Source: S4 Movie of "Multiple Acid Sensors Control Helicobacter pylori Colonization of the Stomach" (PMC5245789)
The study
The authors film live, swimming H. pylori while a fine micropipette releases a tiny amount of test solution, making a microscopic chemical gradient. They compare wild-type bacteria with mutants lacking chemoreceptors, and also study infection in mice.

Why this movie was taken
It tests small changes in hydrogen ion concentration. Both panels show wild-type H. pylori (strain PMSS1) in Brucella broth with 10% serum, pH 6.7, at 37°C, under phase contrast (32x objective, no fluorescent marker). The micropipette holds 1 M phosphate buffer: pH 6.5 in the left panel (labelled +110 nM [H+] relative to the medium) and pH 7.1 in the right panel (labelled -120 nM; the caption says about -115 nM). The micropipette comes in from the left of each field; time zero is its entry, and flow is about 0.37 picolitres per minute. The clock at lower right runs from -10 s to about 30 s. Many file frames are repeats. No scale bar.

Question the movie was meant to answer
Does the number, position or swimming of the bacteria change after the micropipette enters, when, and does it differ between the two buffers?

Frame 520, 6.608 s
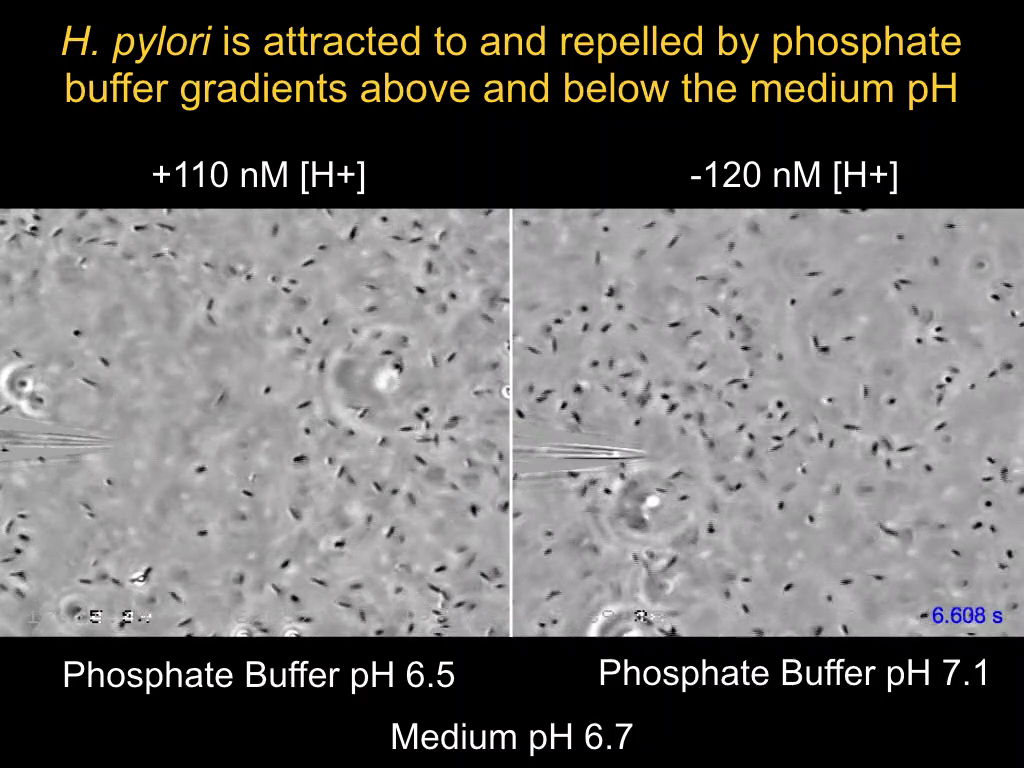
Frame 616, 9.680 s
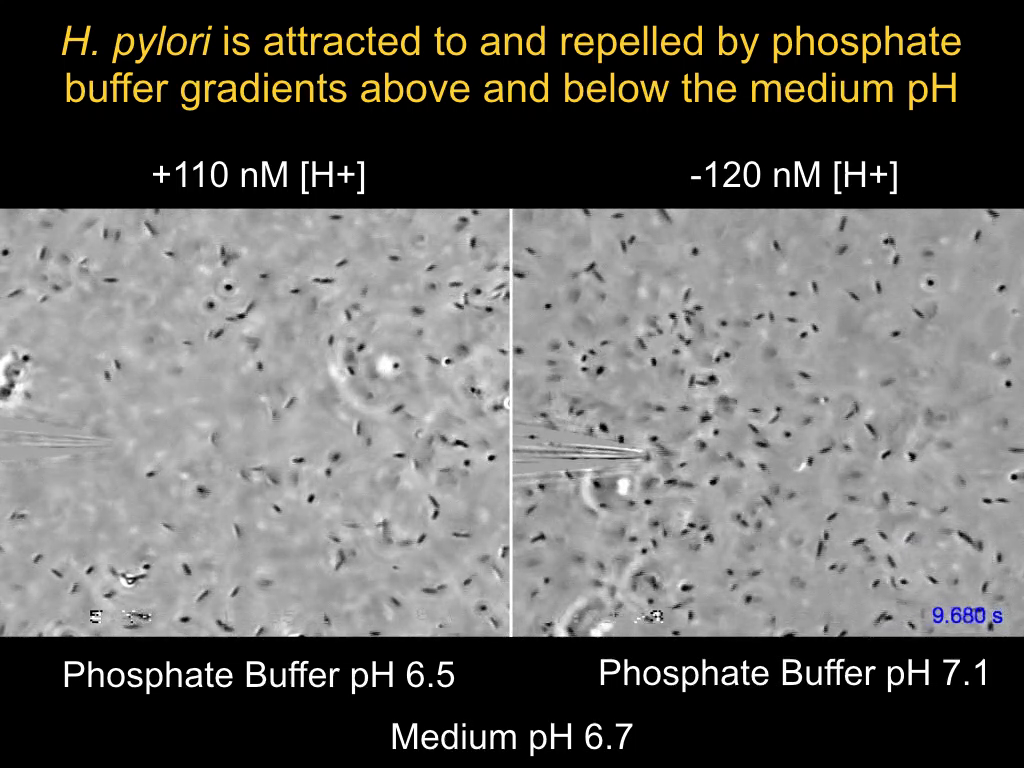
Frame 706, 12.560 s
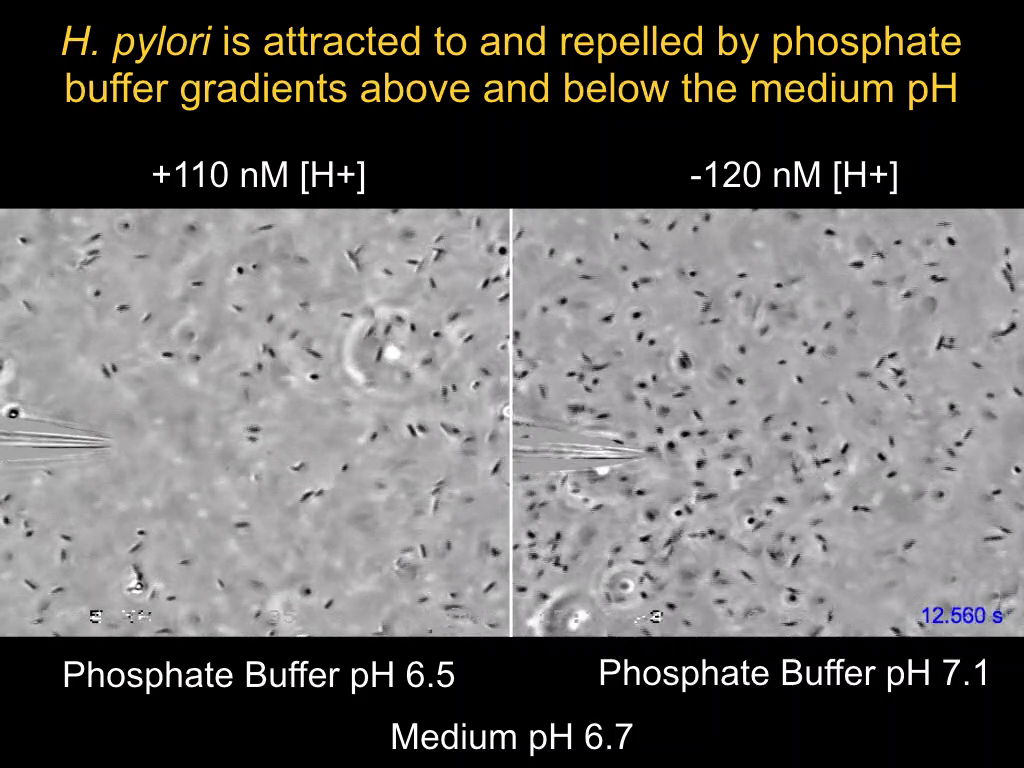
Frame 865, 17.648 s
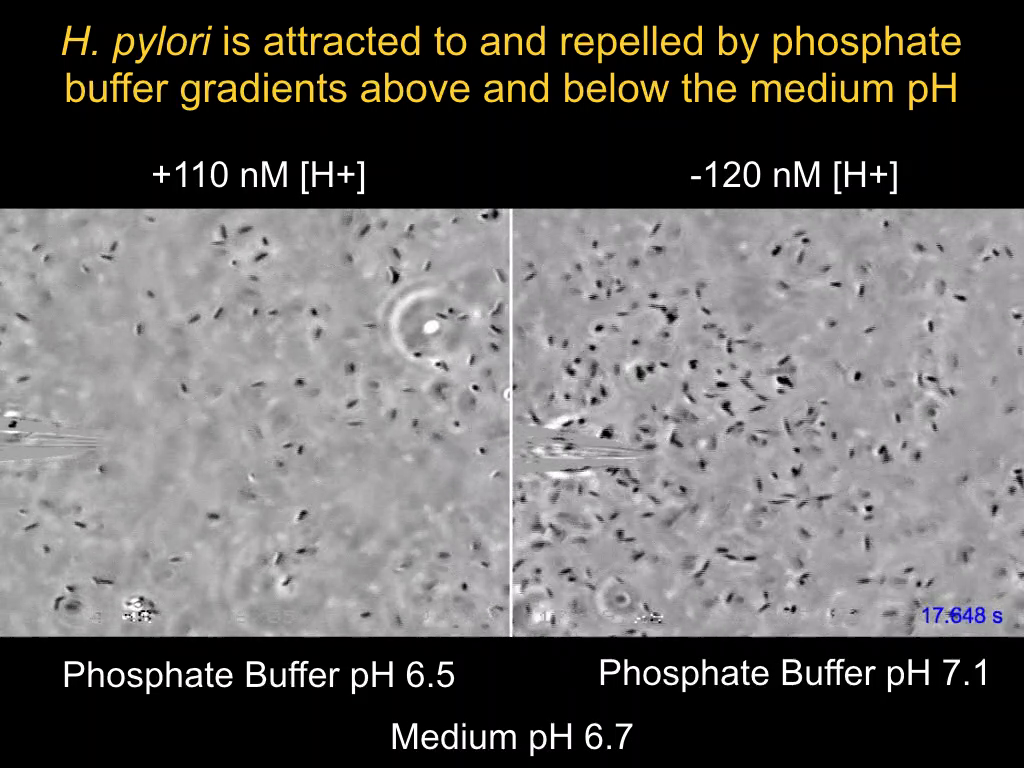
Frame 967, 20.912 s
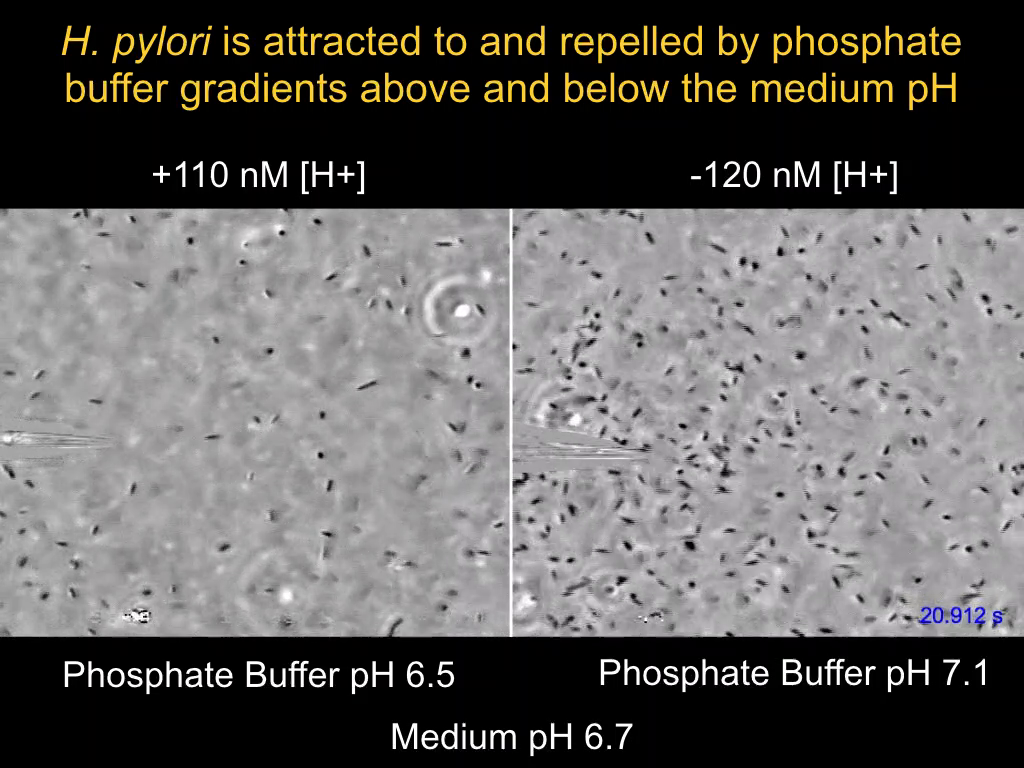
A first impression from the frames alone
Cells respond over the whole field to a source that should change local H+ far less than labelled. Seen: the pH 6.5 field thins and the pH 7.1 field fills many body lengths from the tips; by the end the first holds about 60% fewer visible cells and the second about twice as many. Established: a small steady source falls off as outflow/(4πDr). At the stated 0.37 pL/min and a typical small-ion diffusion coefficient, buffer 10 µm away is diluted roughly ten-thousand-fold, leaving phosphate in the tens to about a hundred micromolar, in a broth with its own buffering. Inference: the labelled difference of about 0.1 µM H+ exists only in the pipette, so the real change at responding cells is probably far smaller, perhaps nanomolar or less. Either the cells sense extremely small H+ changes, the true outflow is larger than stated, or they sense something else carried by the buffer.

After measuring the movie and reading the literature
Pipette acidity is not what bacteria feel
In two filmed fields, Helicobacter left or gathered around a buffer-filled needle tens of micrometres away, where calculation, not measurement, suggests the acidity change is smaller than the roughly 100 nanomolar printed on the movie, so that label describes the needle and is not a measured sensitivity of the bacterium.

The tests that would decide this, local pH at the cells and tracer outflow from the pipette, are absent from all 5 movies, so the size of the stimulus is calculated, not seen.

What is seen: in 2 of 2 panels, one movie per buffer, wild-type H. pylori leaves a pH 6.5 phosphate pipette (219 to 82 objects) and gathers at a pH 7.1 one (135 to 281) by 28-30 s, stable over four thresholds. With a scale borrowed from S7 Fig, density changes by roughly half even 75-100 um away, and most at the tip. Figure 4A plots the same trend. Swimmers may carry the change beyond where it is sensed. Wild type also responded in 3 of 3 other measured movies, to other solutions.

What do the cells feel? The printed +110 and -120 nM are needle minus medium. At 0.372 pL/min the buffer is diluted to about 5e-5 at 10 um and 8e-6 at 60 um. With broth buffering read from S6 Fig, local H+ would change by only 0.17-0.34 and 0.03-0.06 nM. The reader's arithmetic holds, conditional on that flow.

The paper makes this very argument for HCl, then drops it for phosphate. Its own data show the problem: the needle difference needed is 15-25 mM for HCl but 110 nM for phosphate, about 100,000-fold apart.

Is it pH? Very probably. The sign flips at fixed 1 M, intermediate pH does nothing, other acids and NaOH act alike, and the pH 9.2 response largely needs TlpD (1.89x against 1.13x). Against a tidy account: the tlpD mutant rises 1.69x near the tip late, tlpAD loses about half its near-tip cells in HCl, and 40 mM NaOH attracts while pH 7.0 phosphate does not.

How small the change is stays open. PMC11142651 reports 305 fL/min for a similar rig, supporting the stated flow. A textbook resistance estimate with an assumed tip gives hundreds of times more, which would put local changes near the label. My drift test is inconclusive: nothing in S3, but weak outward drift falling with distance in the pH 7.1 panel, which, if real, favours the larger flow.

Conclusion: '100 nM' is not a measured sensitivity. This applies a known point-source limitation, half-stated by the authors and modelled in PMC11142651, to the paper's headline number. Sub-nanomolar sensing remains possible but untested.

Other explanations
1. Outflow much larger than stated (about 50%; compatible with the main claim). A textbook cone-resistance estimate for an assumed 0.5 um tip at 30 hPa gives 95-470 pL/min; real taper, clogging or capillary back-pressure could lower it. AGAINST: PMC11142651 reports a dye-measured 305.5 +/- 31 fL/min for a Femtotip II at 35 hPa, though about 6 pL into 50 uL is about 1e-7 dilution and would be hard to read (inference). My drift test does not settle it: S3 HCl wild type shows none at 100-150 px (-0.07 +/- 1.05 px/s), but the main pH 7.1 panel shows outward drift that falls with distance (1.88 +/- 0.92 px/s at 60-100 px, 1.34 +/- 0.65 at 100-150, about 0.5 beyond 220), as an outflow would give. If real, that is a few hundred pL/min. It is about 2 standard errors, fragments of swimmer tracks contaminate it, and the pH 6.5 panel shows 1.7-2.1 px/s without any fall-off.

2. Cells sense sub-nanomolar H+ changes (about 10%). Follows only if the stated flow is right. No direct evidence.

3. Phosphate, sodium or osmolarity rather than pH as main cause (about 5%). AGAINST: opposite signs at fixed 1 M; pH 6.6 and 7.0 flat (one movie each); 500 mM phosphate pH 6.7 is the buffer control in PMC6715182; TlpD/TlpA dependence; HCl, H2SO4, citrate, NaOH act likewise. FOR a modifying role: the NaOH versus pH 7.0 mismatch above; ionic-strength shift of phosphate pKa.

4. Mechanical pushing or focus change as main cause (under 3%). AGAINST: opposite signs, mutants differ. FOR a small contribution: tlpAD loses about half its cells near the tip in HCl and the drifts in rival 1.

5. Sensing only close to the tip, with swimming spreading the change (about 35% contributor). Raises the relevant H+ change about 6-fold (60 to 10 um), not to 100 nM at stated flow.

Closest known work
Nearest: PMC11142651 (opened by keyword): similar rig (Femtotip II, 35 hPa, about 300 fL/min), diffusion model and A488 dye; a 1 mM source gives about 10 nM at 100 um, the same 1e-5 dilution. Differs: serum with Salmonella/E. coli; H. pylori's 100 nM claim is not revisited in passages read.
PMC5245789 (source, opened): makes the dilution-plus-buffering point for HCl, not for phosphate.
PMC6715182 (opened by keyword): same H. pylori assay and stated flow; 500 mM phosphate pH 6.7 as buffer control; says the source is purposefully concentrated.
PMC8943191 (opened by keyword): E. coli and a low-pH source, local pH estimated by fluorescein and buffering varied, the type of check missing here.
PMC11634455 (opened by keyword): review; no critique of pH sensitivity in passages read.
PMC8406319 (opened by keyword): cites the source for TlpA acid sensing; no reanalysis in passages read.
PMC3143842: tried, not in the open collection.
LEFT AS NEW: only the application to the phosphate experiment, namely the local H+ estimate and the 10^5 mismatch between HCl and phosphate thresholds. Searches 15-18, 22, 29, 30, 37 found no such recalculation, within open titles and abstracts.

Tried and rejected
Detection-threshold check: result stable. Duplicate frames: none adjacent. Outflow from drift of slow particles: inconclusive. S3 wild type and tlpAD show no consistent outward drift; main pH 6.5 shows outward drift without fall-off; main pH 7.1 shows weak outward drift that does fall off (corrected from my first draft, which said neither did). Few near-tip particles, bulk drift and swimmer fragments mean it excludes only flows well above about 10^3 x stated. Independent tracer calibration from amoeba micropipette work: none found. S2 Movie not measured.

